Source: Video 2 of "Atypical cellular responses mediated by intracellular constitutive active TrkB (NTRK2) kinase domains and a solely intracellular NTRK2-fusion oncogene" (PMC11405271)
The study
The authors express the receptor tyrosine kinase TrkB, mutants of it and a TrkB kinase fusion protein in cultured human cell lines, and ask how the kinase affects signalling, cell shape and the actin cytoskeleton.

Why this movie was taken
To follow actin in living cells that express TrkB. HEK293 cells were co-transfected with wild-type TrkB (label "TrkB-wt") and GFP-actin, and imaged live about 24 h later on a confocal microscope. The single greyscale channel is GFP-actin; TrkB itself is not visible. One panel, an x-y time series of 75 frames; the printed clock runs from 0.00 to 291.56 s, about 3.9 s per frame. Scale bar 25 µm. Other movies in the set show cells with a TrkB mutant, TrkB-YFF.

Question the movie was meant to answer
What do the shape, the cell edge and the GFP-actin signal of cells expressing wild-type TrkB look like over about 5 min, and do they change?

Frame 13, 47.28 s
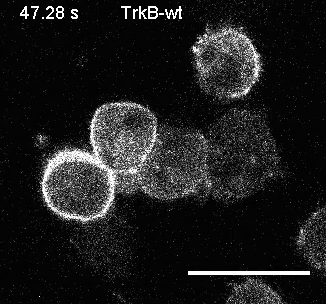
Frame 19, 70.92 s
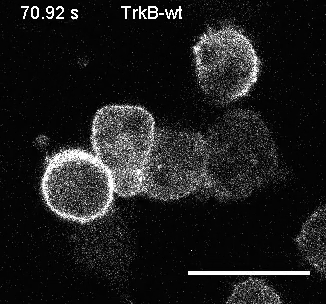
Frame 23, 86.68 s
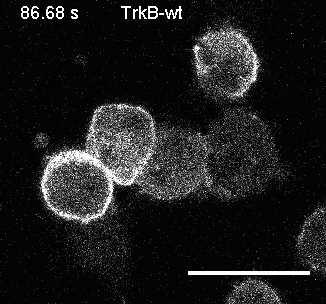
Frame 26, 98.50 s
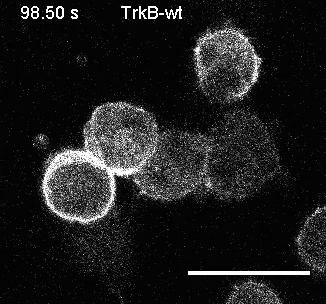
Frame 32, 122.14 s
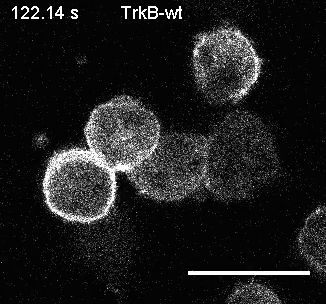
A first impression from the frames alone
Blebbing site moves around the cell: base, one flank, free side, base again, opposite flank, free side. Seen: the base inflates at about 43 s, the flank beside the brightest cell from about 79 s and the free side from about 106 s. The base inflates again at about 169 s, then the flank facing the dimmer neighbour at about 190 s and the free side at about 252-268 s. Each round therefore goes base, flank, free side, but the flank changes sides. The notes stress pole-to-pole alternation and do not treat this switch as a pattern. Known: poorly adherent cells can show oscillating cortical contraction and blebs that travel around the periphery. Inference: a weak cortical zone, or a contractile wave, may travel around the cell, perhaps over its unseen upper or lower surface, instead of switching between two fixed poles. The second free-side bulge is smaller, so the cycle may be damped. One cell completes only about two rounds.

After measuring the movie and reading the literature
A blebbing cell bulges alternately at opposite ends
In one rounded cell, a large bubble came out of the base twice about two minutes apart, and both times its withdrawal was followed by swelling of the far end, while both sides of the cell swelled in both rounds rather than taking turns.

What could not be tested comes first. The movie is one optical section of actin in one cell; there is no myosin, membrane, volume or inhibitor data, TrkB is not visible, and only two rounds were recorded. Mechanism is therefore inference throughout.

What is seen: a large bleb leaves the base at about 43 s and again at about 169 s, and each is withdrawn. In 2 of 2 rounds the free side is flat or hollow while the bleb is out and fills after it has gone, trailing it by about 71 s. The motion exceeds the edge jitter of two neighbours, and there is no splice or bleaching. One full interval, about 125 s, does not establish a period.

The claim that the bleb site travels by one flank, then by the other, fails on its own test. Both flanks swell in 2 of 2 rounds. Only dominance changes: left 1.43 against right 0.92 um, then left 0.48 against right 0.74 um, the same sign in 5 of 5 tracing settings. The right rise did not grow; the left one shrank. The left-right difference also drifts throughout, with about 0.6 um of rightward displacement. With one reversal, chance is enough. Strict base-flank-free order holds in 1 of 2 rounds: in round 2 the flanks swell while the base bleb is still out. In round 1 the free side rises before the upper-right shoulder, so even there no continuous front reaches it. The flank motions are broad swellings, not discrete blebs.

The best reading is an end-to-end cortical oscillation: contraction drives cytoplasm into a weak base, the bleb retracts, and the body refills. Supporting it are the alternation and, in round 1, a fall in body area. Against it, the area fall is weak in round 2 and area dips again after the bleb has gone; flanks follow the base only loosely (r 0.55 and 0.30); and actin tracks retraction well at the free side (r -0.71) but hardly at the left flank (-0.12). Rocking is unlikely because an internal dark patch stays in place. An out-of-plane wave remains possible.

No independent repeat exists: Video 1 is the same recording, and 0 of 6 other round cells traced in it was as mobile by median edge motion, though two had strong local movement. The TrkB-YFF movies were only viewed.

Fig 2A of the source already shows this cell with arrows at base and free side, without timing in the text read. The nearest opened work, 80-150 s contraction waves in blastomeres and 100 s shape cycles in T cells, makes this a modest further case of known behaviour.

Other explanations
1. Contractile wave or weak zone circulating and reversing direction. Test it needs: one diagonal band per round; run and came out against, with motion on both flanks in 2 of 2 rounds, flanks out while the base bleb persists, and the round-1 free side ahead of the upper-right shoulder. For it: ordered edge fronts on parts of each flank, and a small centroid loop in round 1. Its other test, volumetric imaging, cannot be run here, so an out-of-plane wave stays open. About 12%.
2. Independent blebs in chance order. For: 2 rounds, 1 full interval; a reversal of flank dominance has about even odds. Against: base/free alternation in 2 of 2. About 18% for the sequence; for the flank reversal alone, chance is adequate.
3. Rocking or focus drift of a fixed shape. For: single section; slow lateral drift about 0.6 um. Against: dark patch stays put, the bleb inflates, gains a rim and vanishes. About 7%; z-stacks needed to close it.
4. Tracing artefact. Affects 195-245 deg; the bias keeps its sign in 5 of 5 settings and the shapes are visible by eye. About 3%.

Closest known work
Nearest opened: PMC8982894 (passages): periodic contraction waves travelling around mouse blastomeres, 80-150 s, said also to occur in cell culture. Same time scale; differs in being true travelling waves in embryonic cells.
PMC9090490 (opened): T cells with about 100 s biphasic shape oscillation, rear retraction with widening then forward extension; differs in being migrating cells in 3D matrix.
PMC11405271 (source, passages and Fig 2): same cell; no timing.
PMC4632591 (opened): treats blebbing as oscillatory and models retraction; no site order in the passages.
PMC3443220 (opened): receptor-driven ROCK-dependent blebbing in HEK293; no site order in the passages.
PMC9337749 (opened): bleb review; cites Paluch 2005, shape oscillations in cells and fragments (PMC1366569), not openable. Driscoll 2015, periodically protruding cells (PMC4529805), not openable; Kapustina 2013 (PMC3542801) not tried. By title these are probably nearer kin.
Left as new: only the description of two base/free rounds with two-sided flank filling in one TrkB-transfected HEK293 cell.

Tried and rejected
Single travelling front: the kymograph shows motion on both flanks in 2 of 2 rounds. Video 1 as replicate: same recording. Two-lobed cell in Video 1: neck finder failed, no conclusion. Damping: free-side rises 2.0 and 1.8 um, deepest flattening in round 2, so not shown. Regular period: one full interval only. Volume exchange from area: holds in round 1, not clearly in round 2. Kin papers not openable: checks. Not run: edge kymographs of Videos 3 and 4, event timing in the other Video 1 cells.

